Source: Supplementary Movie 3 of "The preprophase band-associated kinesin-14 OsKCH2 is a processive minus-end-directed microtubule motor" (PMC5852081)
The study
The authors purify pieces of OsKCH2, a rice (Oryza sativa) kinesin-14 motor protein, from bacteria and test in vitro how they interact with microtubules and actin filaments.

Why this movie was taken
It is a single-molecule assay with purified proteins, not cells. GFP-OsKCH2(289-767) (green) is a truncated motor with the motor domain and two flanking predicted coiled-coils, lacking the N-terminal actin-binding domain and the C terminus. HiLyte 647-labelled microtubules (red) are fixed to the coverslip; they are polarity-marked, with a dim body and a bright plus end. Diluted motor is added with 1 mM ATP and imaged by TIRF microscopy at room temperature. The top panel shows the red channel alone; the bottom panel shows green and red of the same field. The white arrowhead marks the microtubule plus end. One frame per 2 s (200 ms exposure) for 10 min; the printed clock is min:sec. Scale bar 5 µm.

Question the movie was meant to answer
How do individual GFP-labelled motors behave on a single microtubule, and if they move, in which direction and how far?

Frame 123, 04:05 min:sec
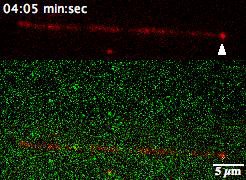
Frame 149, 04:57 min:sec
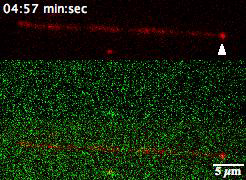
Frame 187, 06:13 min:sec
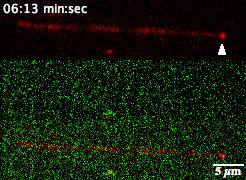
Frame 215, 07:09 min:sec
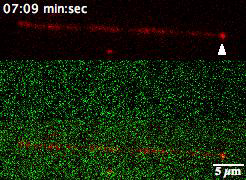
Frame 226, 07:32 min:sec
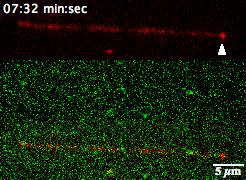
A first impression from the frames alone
One motor apparently crosses about 22 µm of track and runs out of microtubule before it lets go. Seen: one faint line is followed from 04:08 to about 07:21 at roughly 0.11-0.12 µm/s, through two poorly labelled stretches, with no lasting reversal. Inference: at 8 nm per step this would be well over two thousand steps, so the run length is limited by the track and not by the motor. This is extreme for a kinesin-14 without partners. The signal falls to noise in many single frames, so identity depends on the continuity of the line. Survival of the GFP for over three minutes could also mean more than one fluorophore.

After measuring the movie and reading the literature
One motor walks to its microtubule's end
One faint green spot, most simply a single two-headed rice kinesin, walks about 21-22 µm to the minus end of its microtubule and seems to wait there about half a minute; the paper already prints this track, and its published run-length distribution allows for it.

What could not be tested comes first. The number of GFPs on this particle, laser gating, step size and a censoring-corrected run-length fit are out of reach in this file. 'One motor' therefore means one continuous particle, most simply a dimer.

The observation holds. A kymograph along the curved microtubule shows a diagonal beginning about 10.4 µm from the plus end at frame 124-125 and reaching the minus tip near frame 217-221. It covers 21-22 µm at about 108 nm/s. A path search scores 26.2 against at most 10.4 off-track. The spot is dark in 19 of 93 frames, never for more than two together. A thresholded detector breaks the line at frame 186, without a jump. A relay would need a well-placed landing, about 0.5% per handover. Poorly labelled stretches are crossed without pausing.

The particle is dimmer than five of seven other traced runs, which argues against an aggregate. A two-dimer complex is not excluded: about 8% of molecules bleach in three or four steps, and 19-22 s of light is longer than the paper's two example dimers survived, at unknown relative power.

The wider interpretation is only partly right. This run was limited by its track. Six of eight traced runs in this movie end on the lattice instead, and one is cut off by the end of the movie. In Movie 4, same construct, the longest line is about 13-14 µm; my earlier shorter value was a tracking error. The published 4.6 µm exponential predicts about three runs over 22 µm in 332, although the bars fall below the fit in the tail. The run is thus rare but expected.

At the tip, green excess persists over frames 221-237; 0.25% of off-track windows match it, but this window was chosen after viewing. It is one event. A motor in Movie 4 halts for about 70 s near the minus side, at a place another run passes, and tetramers in Movie 5 occupy the tip in nine episodes of 10-62 s. Whether tip geometry causes the wait is untested.

The paper prints this run as the longest line in Fig. 2f left and the tail in Fig. 2h and Author Response Fig. 1. The same group noted track-end underestimation for KlpA; Kar3 dwells at minus ends. What remains is at most an unremarked tip dwell, of a known kind.

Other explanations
1. Small oligomer, about 14%. For: about 8% of molecules bleach in 3-4 steps; survival through 19-22 s of light; forced tetramers have a 16.5 µm run length. Against: dimmer than five of seven other traced runs. Dark GFP and an uneven field weaken this, so it is not excluded.
2. Relay of motors, about 1%. For: dark single frames and the detector break at frame 186. Against: no jump, no dark streak over 2 frames, about 0.5% chance of a suitable landing per handover (estimate from about 13 events).
3. Noise or compression, below 1%: off-track nulls and the authors' own kymograph.
4. Two microtubules end to end, about 2%: smooth crossing argues against; not testable from the red channel.

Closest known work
PMC5852081 (source, opened): the same track is printed and processivity quantified; nothing about the run itself is left as new.
PMC5216134, KlpA (opened): same laboratory and assay; 10.5 µm, called a likely underestimate because most molecules reached the microtubule end. Differs: plus-end-directed, full length.
PMC4338441, Cik1-Kar3 (opened): minus-end-directed, average run 5.2 µm, accumulates and dwells at minus ends; run length rises with team size. Differs: heterodimer with a non-catalytic partner.
PMC6861319, kinesin-3 run lengths (abstract in search only, not opened).
Left as new: at most the unremarked dwell of OsKCH2 at the tip.

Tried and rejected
Relay of motors: not supported. Bright aggregate: not supported; small oligomer remains. Noise: rejected by 30 null paths. No repeated frames or saturation. Fig. 2f's inner red line as the true minus end: rejected, red continues to x≈20. Automatic event counting: rejected because of the plus-directed false detections. First Movie 4 trace: rejected as a tracking error and replaced. My first Movie 4 track fit also missed the motor that stops at x≈19, because it left the microtubule there; corrected in a check.

